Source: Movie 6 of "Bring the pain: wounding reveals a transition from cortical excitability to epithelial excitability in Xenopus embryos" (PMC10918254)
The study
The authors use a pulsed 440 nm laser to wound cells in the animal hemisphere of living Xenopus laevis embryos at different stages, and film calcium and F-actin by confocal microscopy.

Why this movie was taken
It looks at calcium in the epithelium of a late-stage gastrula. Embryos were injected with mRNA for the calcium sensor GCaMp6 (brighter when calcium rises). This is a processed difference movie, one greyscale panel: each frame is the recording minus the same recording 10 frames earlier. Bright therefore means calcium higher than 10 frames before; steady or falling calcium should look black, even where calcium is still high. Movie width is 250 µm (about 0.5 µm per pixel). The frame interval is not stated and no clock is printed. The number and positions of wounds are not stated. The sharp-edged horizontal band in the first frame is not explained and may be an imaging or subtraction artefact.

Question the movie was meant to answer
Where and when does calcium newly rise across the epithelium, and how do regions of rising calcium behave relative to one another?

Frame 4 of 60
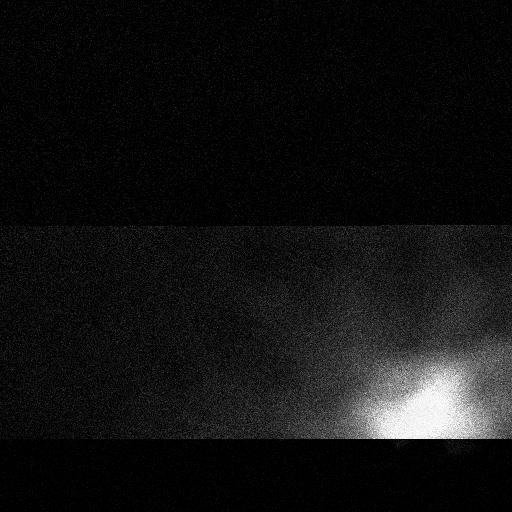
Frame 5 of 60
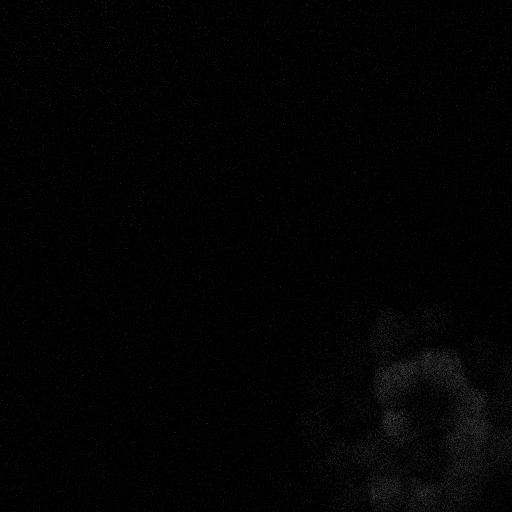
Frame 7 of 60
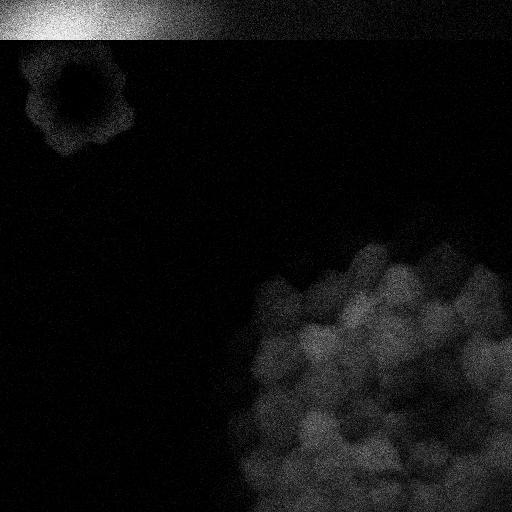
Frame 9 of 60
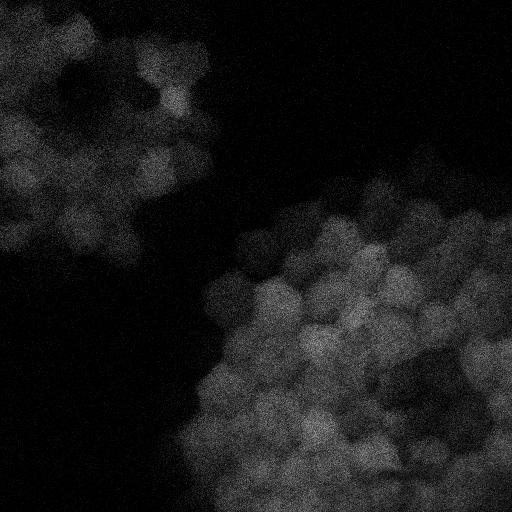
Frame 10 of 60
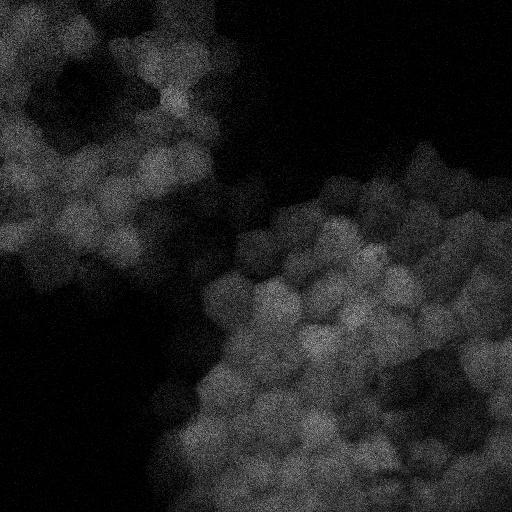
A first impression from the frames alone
The second wound's cells rise almost at once, while the first wound's ring is much dimmer although scanned later after its pulse. Seen: the second ring is scanned within roughly the first fifth of a frame after its flash ends (frame 7) and is already bright. Rows just past the first flash (frame 4) hold only faint patches, and the first ring, scanned about 0.8-1 frame after its flash (frame 5), is still several times dimmer. The later outward spread is not obviously faster at the second wound. Inference: the immediate rise in wounded cells may be separable from the relay. The second site could be more severely damaged (its core later stays darker), more heavily loaded with sensor, or primed by a subthreshold messenger from the first wound. At that time about 100 µm of unresponsive tissue lay between, so priming would have to run ahead of the visible front. With n=2 this is only a lead.

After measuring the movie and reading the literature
Scan timing exaggerates a second wound's brighter ring
The second of two wounds seems to gain calcium far faster than the first, but most of the first wound was hidden by its own laser flash, and measured rings differ by only about 1.2-fold a frame later and about 2-fold in the one small edge seen at equal delay.

When a laser damages a sheet of frog embryo cells, hit cells gain calcium and a wave then passes to their neighbours. The first reader saw the second wound (W2) ring up almost at once, whereas the first (W1) looked several times dimmer a frame after its flash, and wondered about priming.

First, the limits. This is one pair of wounds in one movie. The tests priming needs (swapped order, matched energy, raw baseline) cannot be run, and one measurement favours the reader: in the only rows seen at equal delay, W1's edge is 9.3 levels and W2's 16.9, 1.8-fold, or 2.2-fold by peak.

W2's ring is real: 19 levels a tenth of a frame after the flash, on a background near 1.6. Both flashes last about 214 scan rows. But most of the 'several times' contrast goes. The part of W1 that behaves as wounded, rising by frame 5 and then staying flat, was scanned under the glare. Only its lower edge was seen just afterwards, and it was already rising. In full view, W1's ring in frame 5 equals W2's on hole-outline footprints (20.2 against 19.4 and 20.9), and W2 leads by 1.2-fold over 24 rays, whichever of six centres is used. The brightest pixels give up to 1.6-fold.

Two lower patches of the frame-5 ring were dark in frame 4. They later climb to 53, as relay cells do, so I treat them as relay; if they were wounded cells, W1 was partly late. W2 also has a late sector: its top rows go from 17 to 43 in one frame.

The remainder may reflect heavier damage at W2 (darker core, more flash light nearby) or more sensor; neither is tested. Priming has little else behind it: W2's relay is not faster, and in the paper's re-wounding example the later calcium wave is weaker. In Movie 5, one single wound of one, the hit cell rises with no earlier wound.

That hit cells rise before a relay is seen at both wounds here. It is known: in flies, torn cells fill at once and neighbours follow. The mechanism was not tested here. The source paper's Fig. 6 starts after both flashes and does not compare the rings. I judge the large contrast an artefact of scan timing, with a modest, unexplained difference left over.

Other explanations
1. Priming of W2 by a messenger ahead of W1's wave: about 4%. For: W2 came second and is brighter at equal delay (1.8-2.2 fold, one sliver). Against: tissue between stays at dark level in frames 5-7; W2's relay is not faster (60-90 px shell: W1 28.9 at 1.86 frames, W2 22.9 at 2.22; 90-120 px: 13.7 at 1.82, 7.3 at 2.26; crude, as footprints differ); the paper's re-wounding gives weaker calcium after an earlier wound (Fig. 7A, one example, about 2 min later). 
2. Heavier damage at W2 causes the remainder: about 55%. For and against as above; light is an indirect dose measure. 
3. More sensor at W2: about 25% as main cause of the remainder. Cells around W2 plateau about 1.2 times higher (75-82 against 61-69), enough for the 1.2-fold ring gap but not for the 2-fold sliver gap. 
4. Detector sag after the first flash as cause of the difference: under 5%. A sag is probable (dark level 3.7 to 1.6 in the lines after the flash; Movie 5 unhit cells 23.7 to 19.5), but the level is equal in frames 5 and 7. Adding back 4-9 levels gives 1.14-1.17. 
5. Lower W1 patches are wounded cells that rose late: about 10%. For: dark in frame 4, in the frame-5 ring. Against: they climb on to 53 as relay cells do. 
6. Noise or compression: excluded; dark controls 2.5.

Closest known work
PMC8476025 (opened, passages) is nearest: Drosophila pupal laser wounds show immediate calcium in cells with torn membranes, then spread to undamaged neighbours; the immediate zone scales with wound size. Same: immediate ring, then spread. Differs: fly, controlled energy, no paired wounds. What is left as new: nothing established; only an unexplained 2-fold edge difference in one pair of frog wounds. Shannon 2017 (PMC5627067), cited there for influx within milliseconds, could not be opened. PMC3629559 (not opened; opening of abstract only): instantaneous calcium flash spreading as a wave in fly embryo. PMC10918254 (source, opened): wound waves in Xenopus, and weaker calcium on re-wounding, opposite in sign to priming. One search for priming by a previous wound found no match.

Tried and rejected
A matched-delay comparison centred on (430,415) gave 2.5 against 13.8; set aside because later contours and cell kinetics place the wound-like part of W1 at rows about 340-450, so most of those pixels were outside it. This depends on classing the lower frame-5 patches as relay cells. Late-glow masks fitted W2 poorly and were replaced by hole outlines from frames 15 and 18, which for W1 cover only a crescent. Detector sag as the cause: rejected. Regular laser-pulse stripes in the flash band: no clear period.

